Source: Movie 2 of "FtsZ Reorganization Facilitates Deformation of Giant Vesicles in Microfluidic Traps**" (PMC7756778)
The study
The authors build a PDMS microfluidic chip whose narrowing traps hold giant unilamellar vesicles (GUVs), to test how vesicle shape and membrane tension relate to the organization of FtsZ, the bacterial division protein, inside them. There are no living cells.

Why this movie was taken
It follows a GUV containing purified FtsZ-YFP-mts, which binds the membrane directly through a targeting sequence, under polymerizing conditions. Flow rate in the channel is changed to move the vesicle into or out of the trap; osmolarity of the surrounding buffer is unchanged. Three panels show the same field: left, FtsZ-YFP-mts (green); middle, membrane lipid DOPE-ATTO655 (red); right, transmitted light (DIC), showing the trap walls with their indentations. Several confocal movies are stitched together, so time intervals are not constant; playback is about 70x if this is Movie 2. No clock is printed. Scale bar 10 µm.

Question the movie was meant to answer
What happens to the vesicle's shape, membrane and FtsZ signal as the flow is changed?

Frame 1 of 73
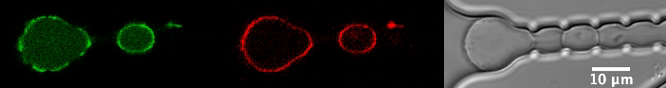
This is a cell-free model of bacterial division: a lipid vesicle enclosing purified FtsZ, a tubulin homologue that polymerizes with GTP into dynamic filaments. In bacteria, FtsA or ZipA tethers these filaments to the membrane at midcell; here the mts sequence anchors FtsZ-YFP-mts directly. DOPE-ATTO655 reports the membrane itself. Flow can press the soft vesicle into a narrowing PDMS trap or release it. Because buffer osmolarity is unchanged, osmosis alone should not change its volume, so deformation has to draw on spare membrane area or raise tension. The experiment asks whether membrane-bound filaments reorganize, or bend the membrane, as shape and tension change.

At present the large vesicle, about 19 µm long, is lodged at the trap mouth, its rounded body outside and its tapered front moulded by the converging walls. The lipid outline is closed and almost smooth, but transmitted light shows a few dots over the body, so small undulations and some spare membrane may already be present; tension is not measured here. FtsZ is split between a diffuse luminal pool and the membrane, where it forms discontinuous patches, including one at the tip; the lipid rim is more continuous, so the patches probably reflect FtsZ assemblies. A smaller FtsZ-containing vesicle sits farther inside the trap, with a lipid-rich fragment beyond it.

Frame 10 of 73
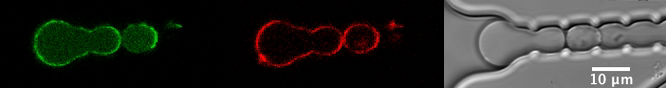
The flow first let the large vesicle back out until it was nearly round, then eased it forward again, and finally pushed it through the first constriction. It is now a dumbbell about 23 µm long, its front lobe filling the first chamber and touching the smaller vesicle. That last step falls between two neighbouring frames, so it was either fast or spans a join between recordings. The walls make the neck: FtsZ shows no enrichment there.

While the vesicle was rounder, FtsZ sat in discrete patches on a finely bumpy membrane, and transmitted light showed dots over its surface, so some spare area seems to have been stored in small, FtsZ-associated bulges. Now the FtsZ rim is smoother and more continuous and the dots are gone, as expected if squeezing raised tension and pulled those bulges flat. A smooth rim in this single plane need not mean loose protein, because filaments wrapping around the vesicle would also cross the plane as a nearly even line. A lipid-rich spot at the rear lacks a matching FtsZ patch, so it may be a membrane fold or attached lipid.

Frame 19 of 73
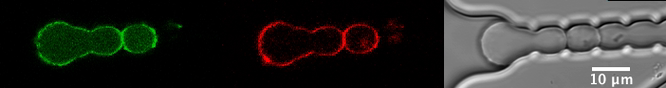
The flow pushes the large vesicle slightly deeper, then eases. Its front lobe first lengthens by about 1.5 µm and presses on the smaller vesicle, flattening their contact, while the rear lobe shrinks, as expected if lumen moves forward through the neck at nearly constant volume. By the end both lobes have retreated partway, so this deformation is largely reversible. The smaller vesicle shifts only slightly and probably acts as a plug.

FtsZ still follows the neck without gathering into a ring there. The rear FtsZ rim now looks a little rougher, and transmitted light shows faint beading along that edge; this may mean small bulges are returning as tension falls, though the change is slight. Correcting my earlier note, the lipid-rich spot at the rear did carry a matching FtsZ focus while the vesicle was deepest, so it may be a membrane fold or bud holding FtsZ. It has since become less conspicuous, but leaving the focal plane could explain that.

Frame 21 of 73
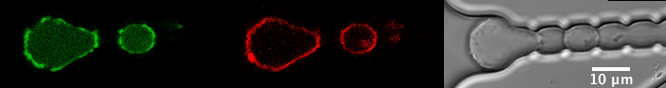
The large vesicle is relaxing out of the trap as the flow eases or reverses, and its FtsZ coat is breaking up as it does so. The front lobe first pulls away from the smaller vesicle with no visible tether, then withdraws through the constriction. The dumbbell becomes a blunt-tipped pear, shortening from about 23 to 20 µm while the rear widens from about 11 to 14 µm, so lumen has flowed back. The neck disappears once the walls stop shaping it, so FtsZ was not holding it.

Most of the FtsZ change comes with the last step: the fairly continuous rim splits into bright patches separated by gaps, including one at the tip, and dots reappear in transmitted light. This strengthens the idea that falling tension frees membrane for small FtsZ-associated bulges. Filaments probably help curve or stabilize them, but cause and effect are not separated here. The rear lipid-rich spot is conspicuous again, so its earlier fading was probably not a true loss.

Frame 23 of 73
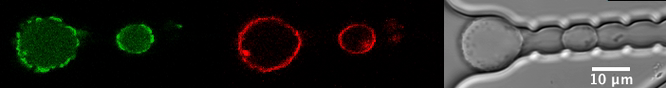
The large vesicle has now almost escaped the trap, and its membrane is storing the area freed by rounding as many small FtsZ-decorated bulges. It shortens from about 19 to 16 µm while its width stays near 14 µm, mostly in the last step, and its tapered tip is gone. A rounder shape needs less membrane to enclose the same volume, so tension probably drops. The longer FtsZ patches give way to shorter arcs around a scalloped rim, and transmitted light shows dots across the surface. Lipid remains continuous beneath the gaps but lies about 0.2 µm farther out under FtsZ than between patches, so the bulges point outward. In other work, FtsZ-YFP-mts rings inside deflated vesicles also push membrane outward (PMC8175707).

The body is somewhat smaller than when it was first round, with a rear-cap radius of about 6.6 rather than 7.1 µm; some volume or membrane may have been lost, though a shifted focal plane could contribute.

The smaller vesicle, still confined, keeps its shape and changes little in FtsZ pattern, which favours a local mechanical cause over a general chemical one. The lipid-rich spot now lies just inside the rim and carries a matching FtsZ focus, so it is more likely an inward fold or bud than bare attached lipid. Faint FtsZ haze beyond the front could be out-of-focus bulges.

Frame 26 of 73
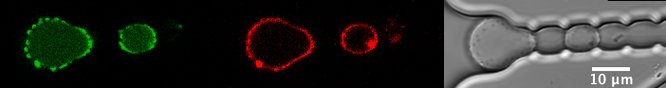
The flow is pushing the large vesicle back into the trap mouth, but this moderate deformation does not erase its FtsZ-decorated bulges. The first step mainly carries it forward by about 1.5 µm; it lengthens from about 16.5 to 18 µm, mostly in the last step, and narrows slightly as the walls mould a tapered front. At the rear, FtsZ now sits in rounder, well-separated beads along the rim, and transmitted light still shows dots there. The taper therefore probably uses only part of the stored area, leaving tension too low to flatten the remaining bulges. At the confined front, FtsZ forms a more continuous arc, possibly because bulges are pressed flat against the walls, though one plane cannot settle this.

The lipid-rich spot shifts about 3 µm along the rear membrane, either sliding in the fluid bilayer or carried by vesicle rotation, and keeps a bright FtsZ focus, which favours a fold or bud holding FtsZ. The smaller vesicle's shape barely changes, but a bright lipid-rich body comes into view near its leading side; its FtsZ rim smooths and then turns patchy again, without a lasting trend.

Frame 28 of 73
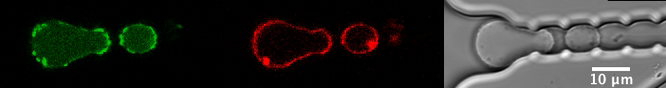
The large vesicle is being driven through the first constriction, and its FtsZ-decorated bulges are now being used up over much of its body. It lengthens from about 18 to 21 µm, slightly more in the second step, while its rear narrows from about 14 to 12.5 µm. Its front rounds into a lobe as the chamber widens, so the walls again make the neck. The row of rear FtsZ beads thins to a few spots, the flanks become smoother and dimmer, and transmitted light shows fewer dots there. Deeper elongation probably draws on stored area that the milder taper spared.

FtsZ is weak along the neck but bright around the front lobe, although lipid runs continuously through both. Filaments or remaining bulges may have been carried forward with the tip, or kept where the membrane is less stretched; either way, squeezing does not recruit a ring. The rear fold or bud keeps its matching FtsZ focus, so it resists this pull better than the small bulges. The smaller vesicle, not yet touched, holds its position.

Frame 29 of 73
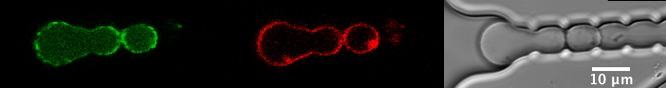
The flow has seated the large vesicle as a full dumbbell again, and its FtsZ coat has partly evened out with it. The vesicle lengthens from about 21 to 22.5 µm as its rear narrows slightly, and its front lobe fills the first chamber and meets the smaller vesicle. The brightest FtsZ spots at the rear shrink into a dimmer rim that still carries short patches, although transmitted light already shows a clean surface. This approaches the earlier dumbbell state, so the loss of bulges on squeezing is reproducible and probably reflects stored area being pulled flat as tension rises. FtsZ assemblies seem to even out a little after the membrane itself.

No ring forms at the constriction: FtsZ there is about three quarters of its level elsewhere on the rim. The lipid-rich spot dims and lies about 5 µm farther forward, without a strong FtsZ focus. This fold had kept its shape during the earlier stretch, but it may now be partly drawn out, or rotated from the focal plane. The smaller vesicle barely moves.

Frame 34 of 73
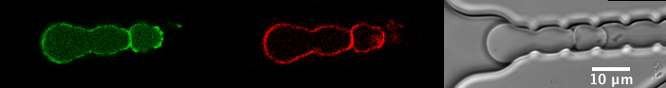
The flow wedges the large vesicle deeper, and the last of its FtsZ-decorated bulges flatten out. Its front advances about 3 µm and its rear about 1.5 µm while the rear lobe narrows by about 1 µm, so lumen is probably moving through the neck. The short FtsZ patches left on the rear give way to a nearly continuous rim, mostly in the first step, which suggests tension is now higher still. No FtsZ ring forms at the neck.

The large vesicle also presses on its neighbour: their contact widens from about 2.5 to 4.5 µm, mostly early, and flattens into a straight interface. FtsZ and lipid are both bright there, as expected from two apposed membranes rather than recruitment. The smaller vesicle shortens slightly and edges forward, yet keeps FtsZ beads on its leading cap, so it probably retains spare area there.

The large vesicle's lipid-rich spot slides along its flank into the neck and fades, consistent with membrane moving forward, or with rotation.

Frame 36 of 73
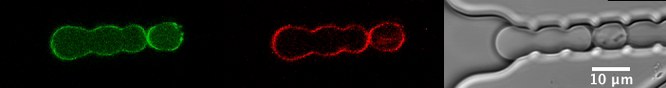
The flow drives the large vesicle through the second constriction, and its smooth FtsZ coat follows the new three-lobed shape without gathering at either neck. After almost no movement in the first step, its front advances about 4 µm and its rear about 2.5 µm in the second. It lengthens from about 23.5 to 25.5 µm while the rear lobe narrows from about 10.5 to 9 µm, so lumen has probably moved forward through both necks.

The smaller vesicle yields as a plug and enters the next chamber, where it rounds up and its flat contact with the large vesicle narrows. Its separate cap patches first broaden and then give way to a longer FtsZ rim with only a few beads, perhaps because its new shape has smoothed the bulges.

The lipid-rich fragment ahead now overlaps this vesicle. A rod-like mark in transmitted light stays where it was in the channel, so the vesicle probably slid over or under stuck material rather than engulfing it; some apparent cap beads may belong to that fragment. The vesicle's own lipid-rich body had lain near its leading side and now lies behind its middle, so it probably lagged inside or rolled with the membrane.

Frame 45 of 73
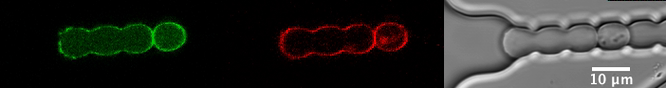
The flow first seats the three-lobed vesicle deeper, then eases, and FtsZ-decorated bulges begin returning at its free rear. The vesicle advances about 3 µm, slowing to a near-standstill, while its rear narrows from about 9 to below 8 µm; it then backs up by about 1 µm and its rear widens slightly. During the deep phase the rear FtsZ rim is smooth. With this small retreat, beads and gaps reappear on the rear cap and transmitted light shows a rougher edge, while the walled flanks stay mostly smooth. Tension probably drops just enough to free some membrane there. Neither neck gathers a ring.

The smaller vesicle, pushed forward and flattened against its neighbour, loses its remaining cap beads as it deepens. It stays smooth after the partial retreat, so its spare area is probably still taken up.

Its lipid-rich body shifts back by about 1 µm with the vesicle, while the rod-like transmitted-light mark stays fixed, so the body probably belongs to the vesicle and only the mark to stuck material.

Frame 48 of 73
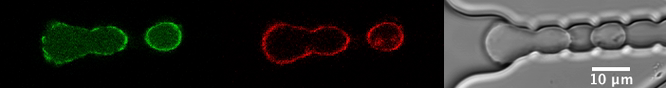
The large vesicle is withdrawing as the flow eases or reverses, and the area freed by this rounding is again being stored in FtsZ-decorated bulges, chiefly at its unconfined rear. Its front speeds up as it retreats, about 1, 2 and then 4 µm per step. In the last step it clears the second constriction, the three lobes become two, and length falls from about 25 to 22 µm. The rear lobe widens from about 8 to 11 µm, so lumen has flowed back. The second neck vanishes with its walls, so FtsZ was not holding it.

FtsZ blurs along the rear, then resolves into short, separated patches over continuous lipid, while the rim along the walled flanks stays smoother. The front tip roughens in transmitted light once free, which suggests bulges can return wherever wall contact is lost.

The smaller vesicle separates and slips back only about 1 µm. No sharp tether is resolved, but a faint axial haze of lipid and FtsZ spans the gap, possibly an out-of-focus membrane strand. It stays lodged with a mostly continuous FtsZ rim, so it probably regains little spare area.

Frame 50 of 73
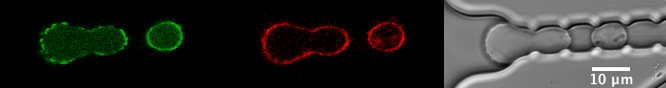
The large vesicle holds its two-lobed shape almost still, about 22 µm long with a rear about 11 µm wide, while its FtsZ coat keeps reorganizing into bulges. At the free rear, uneven patches give way, after a brief stage of longer flank arcs and a large gap, to a row of short, curved FtsZ beads. Transmitted light now shows a scalloped rear edge with dots, so the membrane itself is probably bulging. Smaller beads also mark the front cap, while the neck stays weak in FtsZ. Bulge formation therefore seems to continue after the main retreat, perhaps as filaments rearrange on slackened membrane or as tension keeps falling.

Similar two-lobed shapes during inward pushing had a much smoother rim, so outline alone does not set the FtsZ pattern. Lower driving pressure, history or slight volume loss could explain the difference.

The smaller vesicle stays lodged with a mostly continuous FtsZ rim, which again favours local mechanics over a general chemical change.

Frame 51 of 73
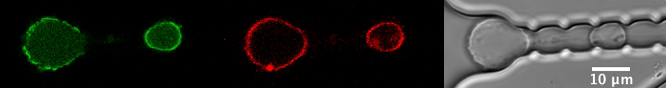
The large vesicle has backed out through the first constriction as the flow eases or reverses, and its membrane is now near its roundest, lowest-area shape. It shortens from about 22 to 16 µm while widening from about 11 to 14 µm, so the front lobe's lumen has drained back and the neck is gone. This occupies one frame step, so it was either fast or spans a join. It is smaller than in its earlier rounded states, about 150 µm² in section against about 180 at the start and 160 after the first release, so it has probably lost volume or membrane, unless the focal plane has moved. FtsZ forms short arcs and beads around a scalloped rear and flanks over continuous lipid, much as after the first release, so the freed area is probably stored again in bulges. FtsZ is weaker at the blunt front, where its cap beads have faded.

The lipid-rich spot reappears brightly on one flank, so its earlier fading was probably rotation or defocus rather than full stretching-out. A faint axial streak of FtsZ and lipid now lies in the vacated chamber, perhaps a blurred membrane strand or shed fragment; whether it joins the two vesicles is unresolved. The smaller vesicle stays lodged with a continuous FtsZ rim.

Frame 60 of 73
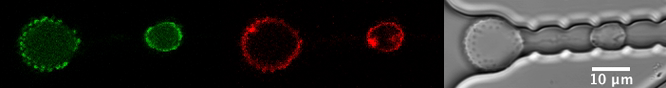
The large vesicle now hardly changes shape, yet its FtsZ coat keeps maturing into separate bulges, so this remodelling outlasts the release from the trap. It backs out by about 1 µm, then settles slightly forward, staying about 16 µm long and 14 µm wide, with its section perhaps a few percent smaller by the end. The rear FtsZ arcs shorten into beads, which finally encircle most of the rim, front included, about 2 µm apart. Transmitted light shows many dots over the surface, and the lipid rim thickens from about 1.2 to 1.6 µm and looks knobbly, so the membrane itself is bulging. Slack membrane probably lets filaments close into small rings that curve it locally, as in the companion movie, where released vesicles show FtsZ rings face-on.

Beads become sharpest in a late step when the smaller vesicle's rim also roughens and FtsZ signal drops about 10% in both vesicles. A join between recordings or a focus shift could therefore explain part of that sharpening, although beads were already forming before it. The faint axial streak in the vacated chamber persists.

The lipid spot leaves one flank, appears as an inward structure at the rear and then brightens on the opposite rear flank, moving steadily one way, so it is probably one fold carried by a rotating vesicle.

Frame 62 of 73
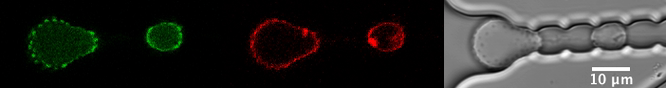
The flow is pushing the large vesicle back into the trap mouth, and its bulges are being used up unevenly. It lengthens from about 16 to 18.5 µm and narrows from about 14 to 13 µm over two steps, while its front advances faster than its rear, so the round body becomes a pear. Along the tapering flanks, the FtsZ rim becomes thinner and weaker, and transmitted light shows fewer dots. FtsZ beads remain at the rear and the free tip, where the edge is still knobbly. Stretching has probably drawn on only part of the stored area, as in the earlier mild push, with wall contact possibly helping to smooth the flanks.

The lipid-rich spot travels from the rear flank to the front shoulder, mostly in the last step, without a clear FtsZ match. If it is one structure, the membrane is flowing forward or the vesicle is rotating. The smaller vesicle is essentially unchanged and not yet touched.

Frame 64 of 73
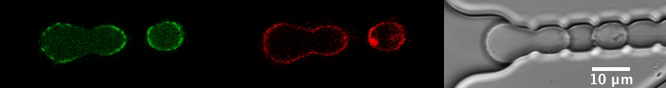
The flow is driving the large vesicle through the first constriction again, and its bulges are being pulled back into the main membrane. In the first step it only lengthens from about 18 to 19.5 µm: rear FtsZ beads become fewer, but dots persist in transmitted light and the free tip stays knobbly, with FtsZ about twice as bright as at the rear. In the second, its front advances about 6 µm into the chamber, length reaches about 22.5 µm and the rear narrows from about 13 to 10.5 µm. The dots then largely vanish and FtsZ lines the front lobe almost continuously, while short patches remain at the rear. FtsZ is weakest at the neck, about half its level elsewhere.

The front lobe stops about 5 µm short of the smaller vesicle, so pressing on a neighbour is not needed for smoothing. In this same outline during withdrawal the front cap was beaded and the rear edge scalloped, which suggests a role for history or driving pressure at the front; the rear FtsZ pattern, however, is about equally patchy in both, so the evidence is only partial.

The lipid-rich spot reaches the tip, then disappears, probably stretched out or rotated from focus.

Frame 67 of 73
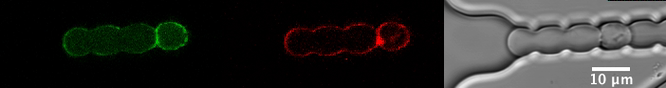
The flow is wedging the large vesicle through the second constriction, and its remaining bulges flatten from the rear forward. Its front advances about 2, then 4, then 2 µm, length rises from about 22.5 to 25 µm, and the rear narrows from about 10.5 to 7.5 µm as lumen probably moves into a third lobe. Rear FtsZ patches fade step by step, while beads persist on the free tip; these then give way to a thin, fairly even rim over continuous lipid. Wall contact or rising tension could explain the tip's later smoothing, and the steadily dimming signal makes weak patches harder to see. No FtsZ ring forms at either neck.

The large vesicle meets its neighbour, and their contact broadens into a flat, FtsZ-bright interface, as expected for two apposed membranes. The smaller vesicle moves forward and shortens slightly, and its cap beads become less distinct, so its spare area is probably used up too. The lipid-rich patch at its rear shifts with it by about 1.5 µm, so that patch is probably attached to or inside it.

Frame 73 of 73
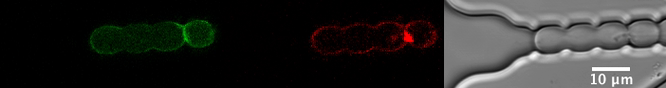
The flow pushes both vesicles almost one chamber deeper, and the large vesicle's FtsZ coat stays largely smooth, so the stretched state persists to the end. The pair creeps about 1.5 µm, jumps about 4 µm in one step once the smaller vesicle yields, then slows. That vesicle acts as a plug: it lengthens and is notched by the constriction, then rounds up beyond it. FtsZ gathers neither at this brief notch nor at the large vesicle's necks. The large vesicle stays about 25 µm long with three lobes, as expected if it slides between similar chambers, needing little extra area. Both signals dim, but FtsZ on the rim and in the lumen fall together, so bleaching or defocus, rather than FtsZ detachment, probably explains the fainter rim.

Two lipid structures now separate clearly. The bright patch travels with the contact, so it is attached to or inside a vesicle; a fainter streak stays with the fixed transmitted-light marks and now lies within the large vesicle's outline, so it is probably stuck to the channel.

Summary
A lipid vesicle encloses FtsZ-YFP-mts, which binds its membrane directly and can polymerize into filaments. Flow drives this closed body through narrow traps, so elongation must draw on spare membrane or raise tension. No clock is printed and recordings are stitched, so I give frames rather than seconds.

After an early release, the vesicle becomes a smooth two-lobed dumbbell by frame 10. It backs out by frame 23, and FtsZ breaks into patches and short arcs on a scalloped membrane. It is pushed in again (frames 24–35) and becomes three-lobed with a nearly continuous FtsZ rim (frames 36–44). Beads return at its rear with the first slight retreat (frame 45). It withdraws by frame 51, and FtsZ beads sharpen through frame 60 at almost constant shape. The last push (frames 61–73) smooths the coat again. Probably, slack membrane is stored in outward, FtsZ-associated bulges, and stretching pulls them flat. The smaller vesicle ahead acts as a movable plug.

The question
The movie answers the descriptive question clearly. Pushing inward makes the round or pear-shaped vesicle lobed, with a smoother membrane and a more continuous FtsZ rim (frames 10, 31, 36). Withdrawal restores rounding, FtsZ beads and surface dots in transmitted light (frames 23, 51, 60): about 4–9 clear dots when released, 0–2 when fully squeezed. The cycle repeats, so the response is reversible. Mild pushing leaves many bulges (frames 26, 62).

It answers the mechanism only partly. Tension is not measured, no FtsZ-free vesicle is shown, and focus and rotation vary. This plane mostly cuts the vesicle through its middle, so it cannot show filaments face-on. The companion movie does: filaments cross the short axis of a squeezed vesicle, and small rings replace them on release. The beads here are therefore probably rings on protrusions, and the smooth rim filaments seen in section. In other work, rings of FtsZ-YFP-mts inside deflated vesicles push membrane outward, with constricted necks far more often than in a low-GTPase mutant (21 of 26 against 4 of 15 vesicles; PMC8175707). FtsZ thus probably shapes the bulges. Dimming makes frame 73 weaker evidence than frame 36.

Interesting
1. The rounded vesicle becomes smaller after each cycle, from about 180 µm² in section (frame 4) to 164 (frame 24), 150 (frame 52) and 142 (frame 59). Similar two-lobed outlines also carry different FtsZ patterns: smooth while pushed in (frames 30–31), beaded during withdrawal (frames 49–50). Lost volume would leave more slack, so it could explain this difference; hysteresis or lower pressure could too. A faint axial streak of lipid and FtsZ after withdrawal may be drawn-out membrane. Confidence is moderate for the shrinkage, because focus could shift, and low for its cause. Test: stepped pressure in both directions, with volume measured in three dimensions.

2. Beads sharpen and encircle the rim, about 2 µm apart, while outline barely changes (frames 51–60). Filaments may slowly close into rings on slack membrane and select a bulge size. Confidence is moderate to low, because one sharpening step (frames 57–58) coincides with a signal drop in both vesicles, suggesting a join or focus shift. Test: timed three-dimensional imaging at fixed pressure, comparing FtsZ-free vesicles and FtsZ with reduced GTPase activity.

3. Wall-made necks never gather an FtsZ ring: FtsZ there stays close to, and often below, its level elsewhere on the rim, and the necks disappear once the vesicle withdraws. This gentle curvature, or brief confinement, may be insufficient to position filaments. Confidence is high for no visible ring in this plane, low for the cause. Test: narrower traps, longer holds and three-dimensional imaging.

